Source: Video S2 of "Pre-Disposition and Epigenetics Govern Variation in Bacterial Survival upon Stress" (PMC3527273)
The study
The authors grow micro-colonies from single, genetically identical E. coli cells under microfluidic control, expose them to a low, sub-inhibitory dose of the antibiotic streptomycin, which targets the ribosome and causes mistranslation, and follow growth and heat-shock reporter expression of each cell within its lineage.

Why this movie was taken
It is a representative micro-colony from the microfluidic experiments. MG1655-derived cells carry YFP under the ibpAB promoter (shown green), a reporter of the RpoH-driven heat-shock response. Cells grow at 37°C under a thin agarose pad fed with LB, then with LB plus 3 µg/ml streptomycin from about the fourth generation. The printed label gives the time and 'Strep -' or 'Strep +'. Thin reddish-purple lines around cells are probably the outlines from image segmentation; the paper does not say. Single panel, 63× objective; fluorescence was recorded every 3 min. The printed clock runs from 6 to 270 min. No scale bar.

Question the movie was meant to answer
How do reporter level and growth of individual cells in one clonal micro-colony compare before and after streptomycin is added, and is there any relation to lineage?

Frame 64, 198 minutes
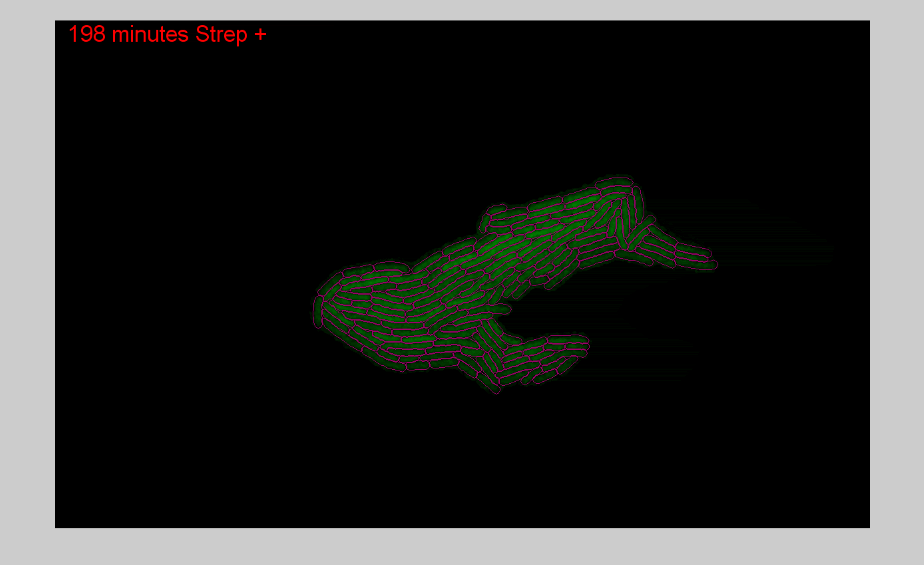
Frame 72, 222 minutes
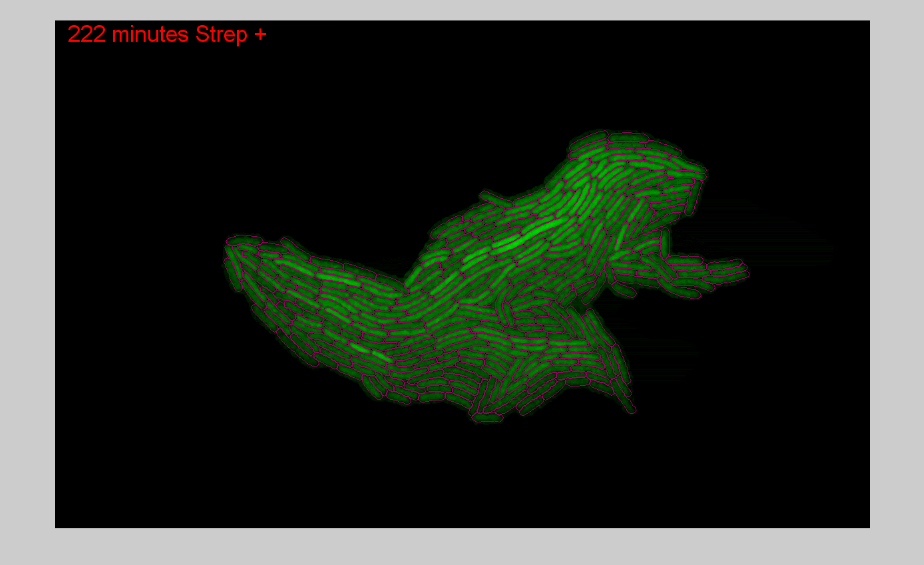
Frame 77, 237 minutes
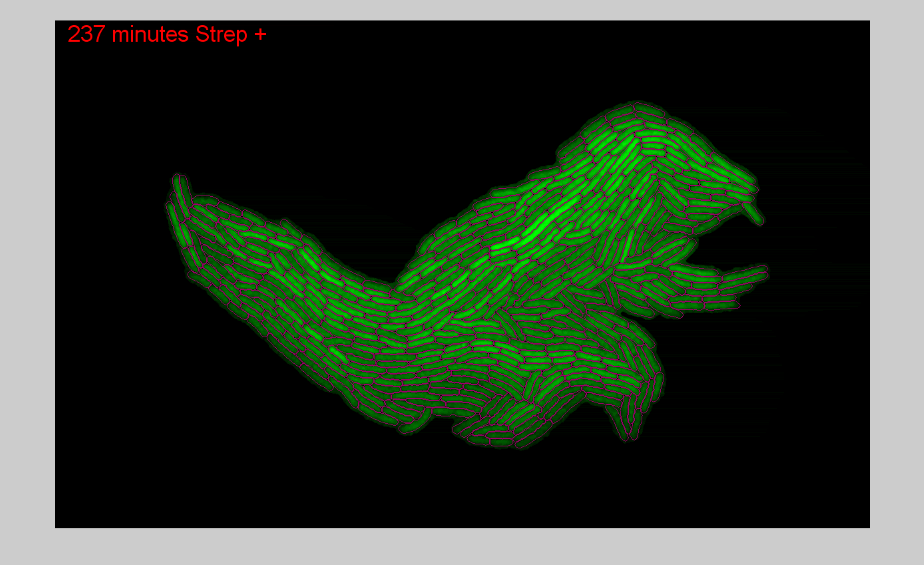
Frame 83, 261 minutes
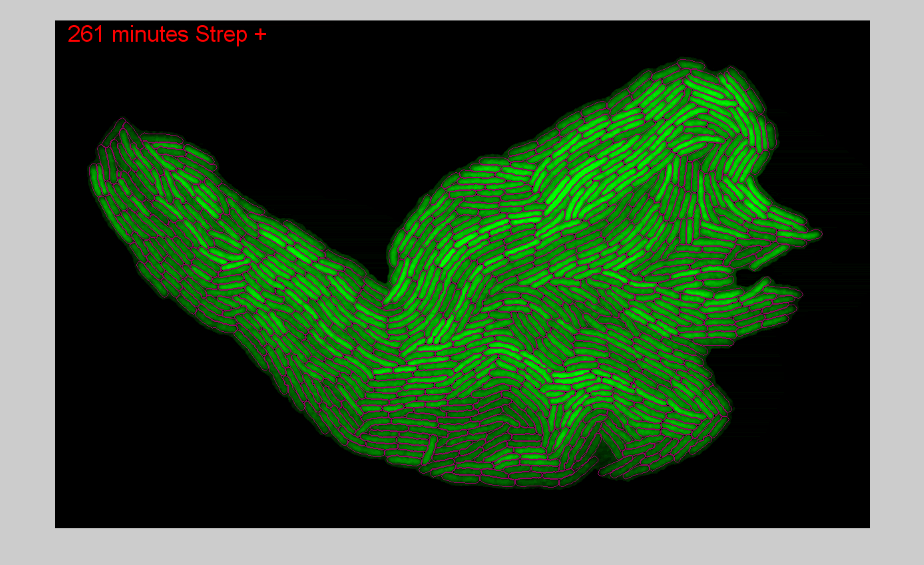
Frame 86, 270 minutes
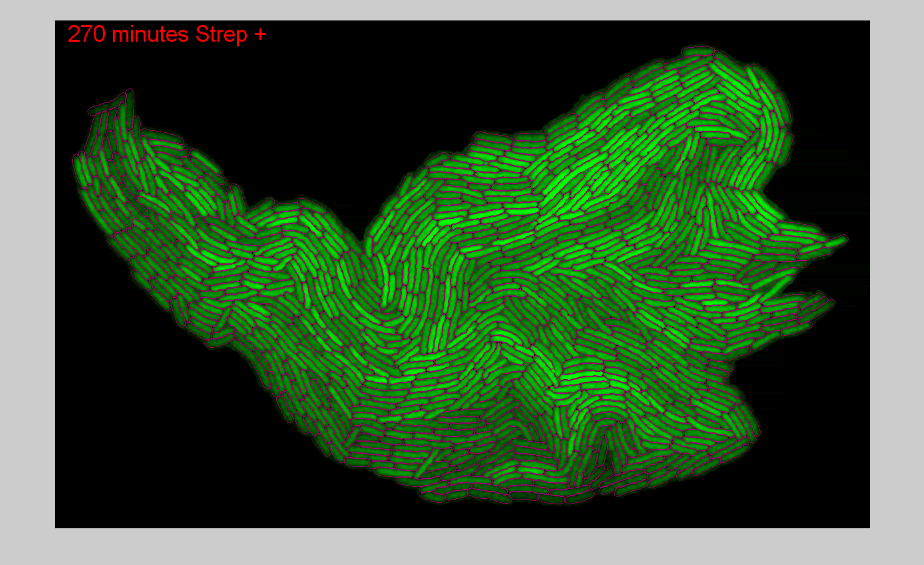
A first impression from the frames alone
The bright family stays ahead for too long to be explained by inherited YFP alone. Seen: bright streaks are present in the long arm by 198 min. The file stands out by 219-222 min and still forms the brightest territory at 261-270 min. By the notes, the displayed gap between dim and bright cells widens about fivefold from 165 to 261 min while the colony goes through roughly three doublings. Established: if bright and dim cells made stable YFP at equal rates and grew equally, each doubling would halve the gap. Inference: the bright cells must keep making YFP faster, or grow more slowly, for more than a generation. That points to a heritable RpoH-on state or a retained load of damage. It revises the notes' statement that inherited YFP alone could explain the territories. It could explain the early sister pair, but not a gap that widens. Nonlinear display scaling is the main caveat.

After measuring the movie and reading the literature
Bright stressed families stay bright beyond inherited YFP
In two tracked colonies under streptomycin, families of cells that were bright early kept a brightness lead that inherited fluorescent protein alone cannot explain; the source paper already reports this long memory on one of the same colonies.

Tests not run come first: raw intensities were unavailable, promoter activity was measured in only one colony, and the family make-up of the upper lobe at 270 min was lost to a script error. The cause of the memory is untested.

When a micro-colony of E. coli is fed a low dose of streptomycin, its heat-shock reporter rises unevenly. The first reader saw a bright file staying ahead too long for leftover YFP to explain. The core is right, and the source paper already says it about this colony.

I segmented cells from the printed outlines and linked them without using brightness. In 150 of 155 families present at 198 min, a unit of ancestral excess becomes 1.64 units at 240 min and 1.35 at 270; dilution alone leaves 0.34 and 0.18. The effect survives adjustment for edge distance, and kin resemble each other more than non-kin at matched spacing, though only slightly when touching (0.63 against 0.52). Before streptomycin, slopes are near the dilution value, in only 11-16 cells. Video S3 repeats the persistence; Video S1 was not tracked.

Some details were overstated. The same-family gap does not widen fivefold; from 165 min it goes from 16 to 43 and then 30. It stops growing after 240 min while the relative lead falls from 1.90x to 1.43x. The bright file is at least nine families, two of which drift back toward the middle.

Why does the lead last? In this colony bright families make YFP 1.88x faster at 198-216 min, 1.27x at 222-240 and 1.04x at 249-270, while growth falls to 0.83x, 0.79x and 0.69x of dim families. Output seems to build the lead and slow dilution increasingly to hold it. Several measurements limit this. Additive display steps push the later production ratios toward 1 (inference). Production remains alike within families late (0.28 against 0.00 shuffled). Growth was unrelated to brightness at 186-204 min, and in Video S3 bright families had as many or more progeny in 8 of 9 overlapping intervals. So the slow-growth arm is a one-colony, late result.

The paper finds a memory of one doubling before stress and up to three after induction in Video S2. Text S1 rejects a linear model and adds feedback on production and growth. Bright cells growing slowly is its Fig 1A. Inherited aggregates as memory are reported in PMC6112618. Only the split over time between production and dilution was not found in what I read, and it stays tentative.

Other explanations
1. Inherited stable YFP with equal production and growth: excluded as sufficient; slope 1.35 [1.11-1.57] against 0.18 at 270 min in 150 families, and again in S3. Under 3%.
2. Slower dilution alone: growth alone gives 33 of 62 at 222 min, brightness and growth were unrelated at 186-204 min, and S3 shows a widening gap without slower growth. About 5% as sole cause.
3. Higher promoter output alone: fits early and S3; in the main movie bright families clearly grow slower late (0.69x) and the production lead falls to 1.04x, partly because of display steps. About 20%.
4. Display scaling or offset: offsets cancel in a gap; a gain change at 240-249 min or a nonlinear display is not fully excluded. The result already holds by 222 min, before that step. Under 5%.
5. Position or blur: slope survives edge adjustment. At 234 min, 25-40 px apart, kin 0.76 and non-kin 0.31; within 15 px only 0.63 against 0.52, so glow or local relatedness matters. Under 5%.
6. Tracking swaps would mix families and shrink the slope (inference).

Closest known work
Nearest: PMC3527273, the source paper (opened: text, Figs 1, 3, 4, S9, S11, S19, Text S1). Same colony, reporter, argument and conclusion. Left over: only the time-resolved split between production and dilution in bright families, in one colony.
PMC6112618 (opened at passages): E. coli protein aggregates, including streptomycin-induced ones, inherited asymmetrically for many generations. Same idea of a retained load; differs in following memory after stress removal with IbpA fusions.
PMC13221348 (opened at passages): theory of expression, dilution and memory; no streptomycin families.
PMC3847955: search listing only.

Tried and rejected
First tracking of Video S3 failed (many lost cells) and was discarded; a re-segmentation worked. S3 promoter activity was not computed because its cell areas are underestimates. The late production fit in a check included the 240-249 min step and was redone without it, but other additive steps remain uncorrected. Pre-induction slopes from frames 43-53 (about 1.1-1.2) span or follow streptomycin addition and are not a control. The kin test at 270 min and the lobe make-up were lost to a script error.

